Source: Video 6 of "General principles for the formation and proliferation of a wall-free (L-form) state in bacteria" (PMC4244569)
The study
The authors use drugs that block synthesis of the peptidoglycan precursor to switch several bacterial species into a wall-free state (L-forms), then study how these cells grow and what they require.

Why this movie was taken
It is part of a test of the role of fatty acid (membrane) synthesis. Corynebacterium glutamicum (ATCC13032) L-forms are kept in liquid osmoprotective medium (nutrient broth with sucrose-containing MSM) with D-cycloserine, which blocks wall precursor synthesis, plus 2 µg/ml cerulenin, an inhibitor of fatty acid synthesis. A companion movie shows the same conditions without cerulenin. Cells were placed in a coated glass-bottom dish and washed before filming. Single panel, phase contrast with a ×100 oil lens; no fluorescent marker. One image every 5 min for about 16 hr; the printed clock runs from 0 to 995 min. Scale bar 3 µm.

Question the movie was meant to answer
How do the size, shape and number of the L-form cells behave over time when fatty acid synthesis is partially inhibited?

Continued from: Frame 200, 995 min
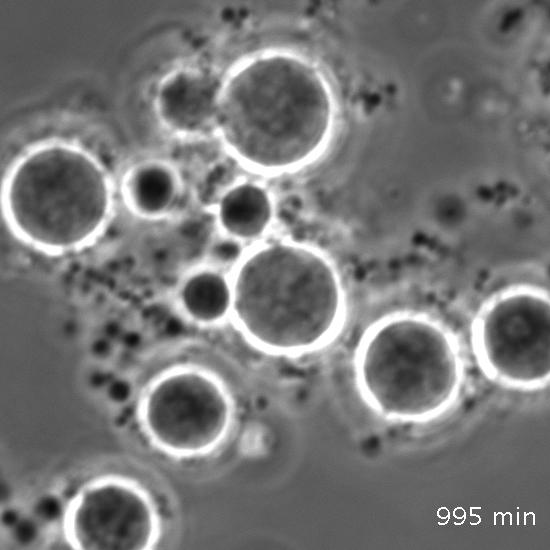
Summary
Without wall precursors, these *C. glutamicum* cells rely on membrane for their boundary and sucrose for osmotic protection. Growth adds volume and surface; in other L-forms, surplus surface lets cells deform and divide without FtsZ.

From the first half hour to about 430 min some cells had that surplus. A left-group cell drew out into a dumbbell about 6 µm long at 175 min and may have split into two. The lower right-group cell held a neck from about 165 to 235 min, nearly cut off its lobe at 345 to 370 min and then drew it back by 425 min. Its membrane process lengthened to about 8 µm. Granules accumulated, some strung on visible threads.

Swelling then dominated: the reference sphere goes from about 2.7 µm at 0 min to 4.6 at 490, 6.3 at 860 and 6.7 at 995. That is roughly sixfold more surface and fifteenfold more volume, so lipid synthesis must have continued. Several cells faded and returned, through focus or drift rather than death; the large right-group body that left view by 880 min probably drifted out, and whether it was two fused cells is unsettled.

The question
The movie answers partly. Size is clear: the L-forms keep enlarging, many to about 5–7 µm. Shape is fairly clear: lobes, necks and a thin process appear mainly early, and smooth spheres dominate later.

Number is unclear. No large daughter was followed through separation, but more bodies are present at 995 than at 0 min. Drift brought some in, and small progeny were probably made. In the companion movie without cerulenin, cells stay irregular, elongated or necked for hours, do not become a set of large smooth spheres, and by 995 min a crowded mass of small, irregular bodies and granules covers about three quarters of the field, against about half here. That contrast fits cerulenin leaving too little surplus surface for division while swelling goes on. It rests on one field each, so many cells would need counting.

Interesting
First, small bodies grow. The dark body on the reference sphere's flank measures roughly 1.4 µm at 630 min, 2.5 at 800 and 3 at 995; the one beneath the upper cell also enlarges, and so does a body first seen pressed against the left group's top cell at 495 min. They could be viable small progeny. I am fairly confident of growth, not of origin; DNA and membrane dyes with confined cells would test it.

Second, some bodies stay against large cells, and beads line up in strings, a few with a visible thread (105, 465 and 930–945 min). *Listeria* L-forms make similar strands that carry cytoplasm between mother and progeny (PMC5123018). Membrane links are likely for the threaded beads and only possible for the touching bodies, where adhesion would look the same; membrane dye, photobleaching of a cytoplasmic fluorescent protein, or gentle flow would separate them.

Third, large spheres look paler and more mottled than small ones. Cytoplasm may be diluted, or internal vesicles may form, as the inclusion at 985–995 min hints. Confidence is low because phase contrast lightens the centre of large objects; quantitative phase imaging and confocal membrane imaging would tell.

